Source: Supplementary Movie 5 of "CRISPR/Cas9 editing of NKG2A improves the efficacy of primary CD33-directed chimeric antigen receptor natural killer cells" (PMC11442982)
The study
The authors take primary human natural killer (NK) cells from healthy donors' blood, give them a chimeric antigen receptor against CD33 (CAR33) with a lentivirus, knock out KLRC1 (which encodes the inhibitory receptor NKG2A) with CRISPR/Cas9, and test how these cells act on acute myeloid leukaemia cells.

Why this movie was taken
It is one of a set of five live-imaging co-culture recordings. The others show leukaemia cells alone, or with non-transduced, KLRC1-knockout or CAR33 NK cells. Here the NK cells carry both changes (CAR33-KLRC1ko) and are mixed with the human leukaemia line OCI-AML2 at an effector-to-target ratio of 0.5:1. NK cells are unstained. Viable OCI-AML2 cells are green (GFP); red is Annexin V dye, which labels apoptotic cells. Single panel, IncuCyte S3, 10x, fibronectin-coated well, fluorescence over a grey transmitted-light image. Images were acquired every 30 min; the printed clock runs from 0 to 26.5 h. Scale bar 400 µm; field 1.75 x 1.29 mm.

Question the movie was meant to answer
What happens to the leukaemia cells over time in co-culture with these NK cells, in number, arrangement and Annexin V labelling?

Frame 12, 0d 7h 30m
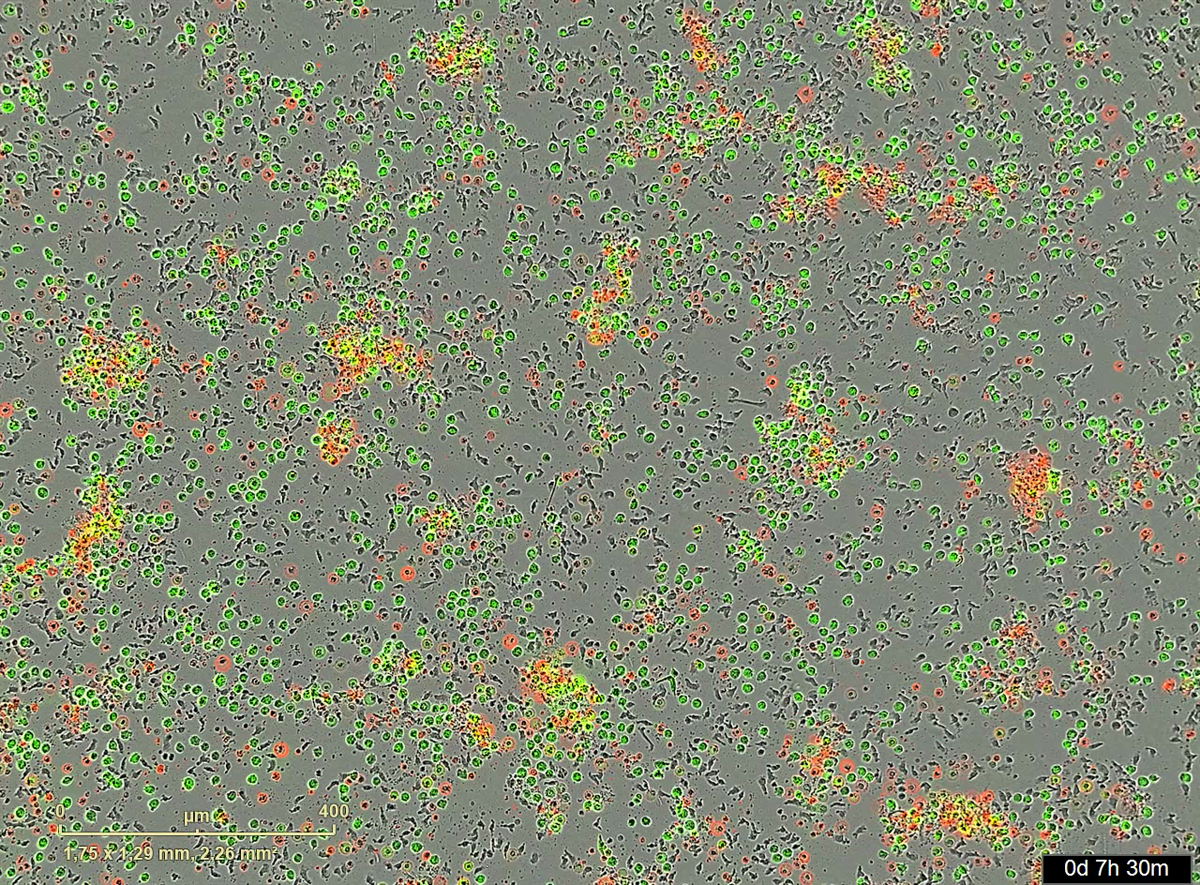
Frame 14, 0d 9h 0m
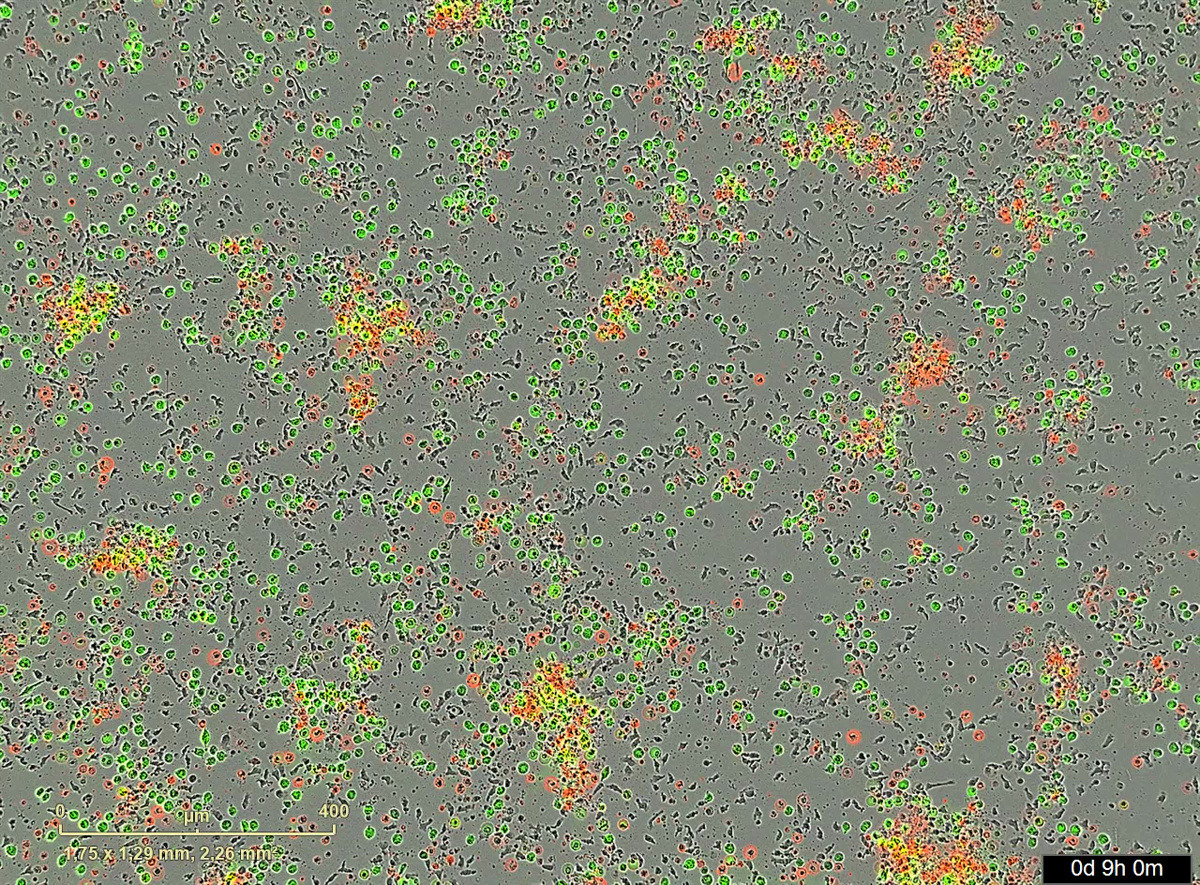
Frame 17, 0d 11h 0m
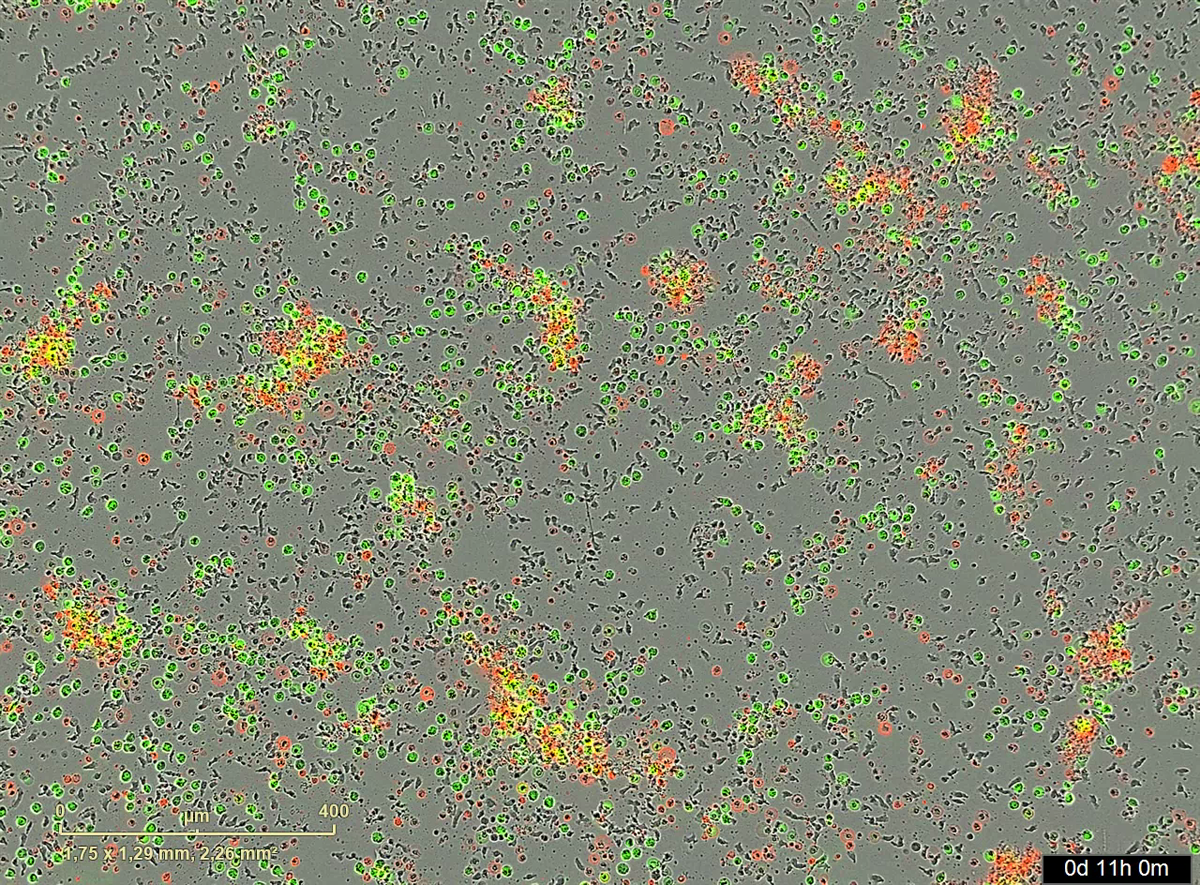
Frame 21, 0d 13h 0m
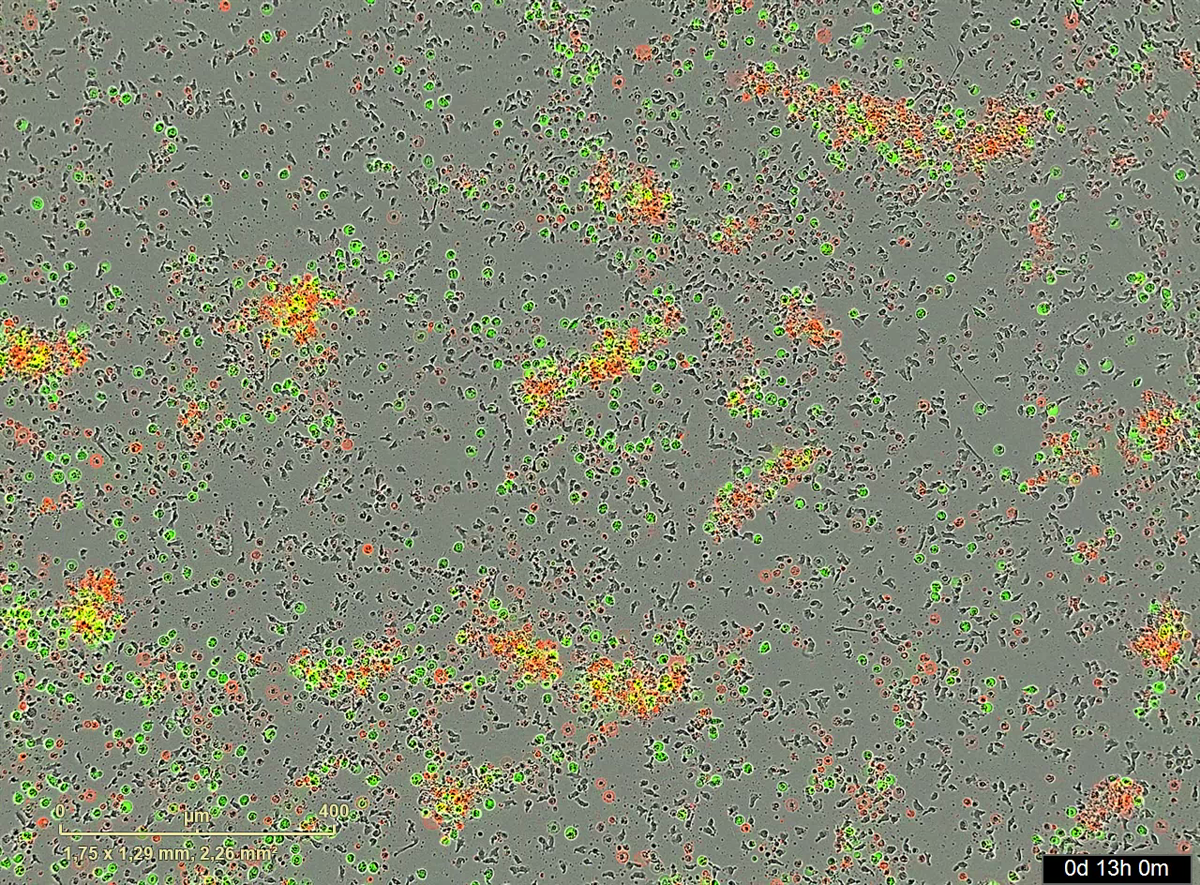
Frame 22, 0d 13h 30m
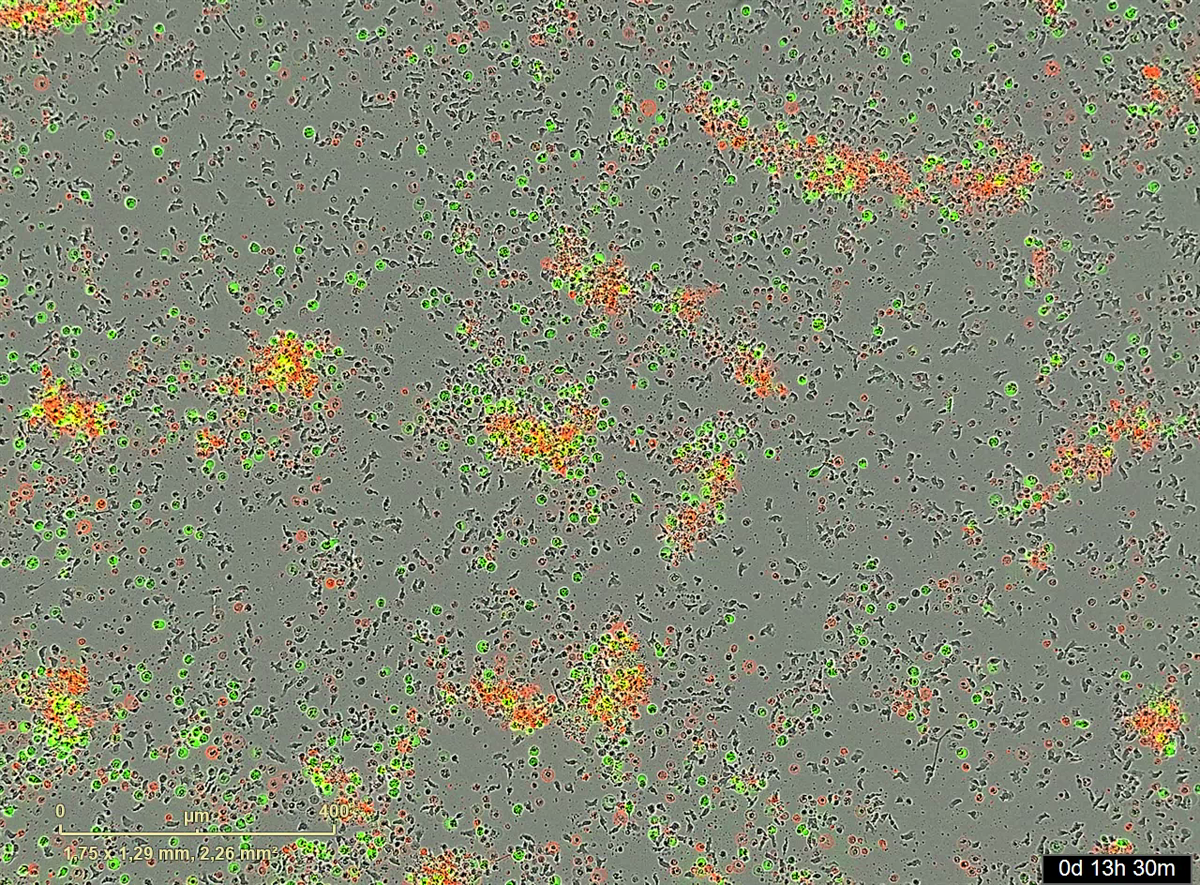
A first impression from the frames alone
Leukaemia cells gather while still viable, and phosphatidylserine exposure follows. Seen: at 7.5 h a dense, mostly GFP-positive group with unlabelled cells has little Annexin V, and by 9 h its probable successor is smaller and mixed with Annexin V. The central aggregate repeats the order between 12 and 13 h. This argues against clusters being only piles of cells that were already dead. Inference: NK cells may create local killing niches where one effector reaches several targets. My notes record similar knots with non-transduced NK cells, where leukaemia still grows, so gathering and lethal output seem separable. Overlapping piled cells and uncertain cluster identity at 30 min or longer intervals weaken the case.

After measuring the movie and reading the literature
Leukaemia clumps mix living and dying cells
Leukaemia cells mixed with killer cells collect into clumps that hold both living and death-marked cells, and in the three wells with engineered killer cells crowded places became richer in death-marked cells than the rest of the field, but this movie cannot show whether cells gather alive first and die afterwards.

The order itself cannot be tested here. That needs tracked cells, labelled NK cells and a death hazard inside and outside clumps. The movie has steps of 30 min or more and unstained NK cells.

Primary NK cells carrying a CD33 receptor and lacking NKG2A were mixed with GFP leukaemia cells. The first reader named two places where leukaemia cells gather alive and take up Annexin V later. One of the two follows that order, weakly. The group right of centre goes from 44% to 56% red between 7.5 and 9 h, against 45% to 49% for the field, but it already had a red core and a separate red knot reaches it. The central aggregate was red already when named and shows no sustained rise.

Group-level tests disagree. Measured by labelled area, 70 of 72 newly detected clumps were redder than the field. A check showed this measure is biased: leukaemia alone gives 21 of 21, and the densest label is too red at the first frame, before any clump. I withdraw it as evidence that dying cells gather first. When crowded spots are found without using colour, 9 of 13 in this movie were redder than the field, but only 3 of 16, 10 of 26 and 1 of 3 in the CAR33, unmodified and knockout movies. Red cells do become neighbours of each other from 2 h while green cells are still unclustered, but local killing would give the same, and leukaemia alone has some red-red excess too.

Counting cell-like objects in the most crowded 5% of the field, red was 39 of 205 at the start, equal to the field, and 127 of 157 at 13.5 h, against 61% in the field; by the end the whole field had caught up. The CAR33 and knockout wells also became redder than their fields in crowded places. The unmodified well did not: it ended at 27 of 252, below its field. This agrees with the reader's order but does not prove it, since crowding at the start is chance crowding, piles blur colours and merge objects, and time-reversed links give nearly the same changes.

What is seen: clumps in four NK wells hold living and dying cells, so they are not only piles of the dead; leukaemia alone, in one well, makes green sheets. Why they form, and whether they are killing niches, is untested.

The paper reports the apoptotic clusters and shows them late, without timing. T cells swarm through CCL3 and CCL4 and kill better at high local density; the paper's NK cells raise both genes, and the link to these clumps is only my inference. The certain part is ordinary and already printed.

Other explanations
1. Viable gathering first, death following inside the clump (the reader): about 35% as a common sequence. For: event A; crowded places were 39/205 red at frame 1 and above the field from about frame 7 to 25 in main, with similar rises in KLRC1ko and CAR33; new crowded spots found without using colour, frames 2-12, had red fraction below 0.35 in 4/13 (main), 15/16 (CAR33), 2/3 (KLRC1ko), 16/26 (NT). Against: 9 of 13 new spots in main were redder than the field (pooled 0.44, field 0.30); event B; frame-1 crowding is chance crowding, as green-green pairing is at or below random until about 7.5 h; low-red area segments redden the same forwards and backwards in time (NT +0.17 and +0.20; main +0.27 and +0.25, n=4).

2. Dying cells gather first and recruit living ones: about 15%. For: red-red neighbour excess 1.05 (z=0.4) at 0 h, 1.37 (z=4.3) at 2 h, 1.71 (z=9.1) at 3.5 h; red foci with green cells around them; 70 of 72 area-defined births redder than the field. Against: that area test is biased, as leukaemia alone gives 21 of 21 above field; leukaemia alone has red-red excess 1.3 to 1.8; colour-blind births above field are only 3/16 (CAR33), 10/26 (NT), 1/3 (KLRC1ko); local killing would also make neighbours red.

3. Only piles of already dead cells: under 5%. Against: green cells in clumps.

4. Haze, threshold and mistaken identity create the local sequence: about 20% as the whole account of events A and B, likely a contributor. For: red knot meets group A; detectors disagree.

5. Killing niche with higher hazard per contact: not tested. Cells outside clumps redden too (sparse red area 0.18 to 0.66).

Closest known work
Nearest opened: PMC11442982 (source). Same: apoptotic clusters in these co-cultures. Differs: no time order or composition over time.

PMC7669268 (opened, passages): cytotoxic T cells, including human effector and CAR T cells, swarm to engaged targets through CCL3/CCL4. Same: local convergence on target engagement. Differs: T cells at tumour masses; effectors, not suspended leukaemia cells, are followed.

PMC8410835 (opened, passages): T cells kill by additive sublethal hits, favoured by high local T-cell density and swarming, with contacts and death tracked per cell. Same: gathering of effectors precedes and favours death. Differs: T cells and adherent solid-tumour targets; it has the single-cell test this movie lacks.

Abstract only: PMC5225448 (NK-NK clusters and IL-2); PMC4822012 (NK-AML conjugates, LFA/ICAM-1).

Left as new: at most, that unmodified NK cells also make mixed clumps which do not become death-rich relative to the field, in one well. No paper on the order in NK-leukaemia clumps was found in 7 searches, which were limited to titles and abstracts.

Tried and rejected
- My own "clumps are red from birth" reading (70 of 72 above field), withdrawn. Leukaemia alone gives 21 of 21, and the densest label area is already red-biased at frame 1 in all five movies. Stricter isolation (60 px, frames 2-12) still gave 19/19 in main, but carries the same bias. Colour-blind births gave 9/13, and 3/16, 10/26, 1/3 in CAR33, NT, KLRC1ko.
- Forward against reversed linking of object-based segments: main has only 7 links (4 up forward, 3 up reversed), no verdict. NT low-red segments: 180/289 up forward, 160/271 up reversed (+0.074±0.011 and +0.046±0.009); leukaemia alone +0.029 and +0.028. CAR33 low: 11/20 and 12/18 up. Mostly regression to the mean.
- Area segments: main 0.6-0.8 red bin +0.018 forward, -0.014 reversed, a trend shared with the whole field.
- Cross-lag regression: in main, frames 1-11, green-to-red 0.014±0.012 and red-to-green -0.064±0.017; frames 12-21, both 0.067. Not decisive. Birth sites show no enrichment of either colour one frame before in main, so clumps move in faster than the sampling.
- Blue-channel texture as a colour-independent detector: failed in main (2 segments) and KLRC1ko (0). In NT and CAR33 it found dense low-red groups whose reddening was equal forwards and backwards.
- Single-cell tracking and hazard: not possible at these intervals without labelled NK cells.

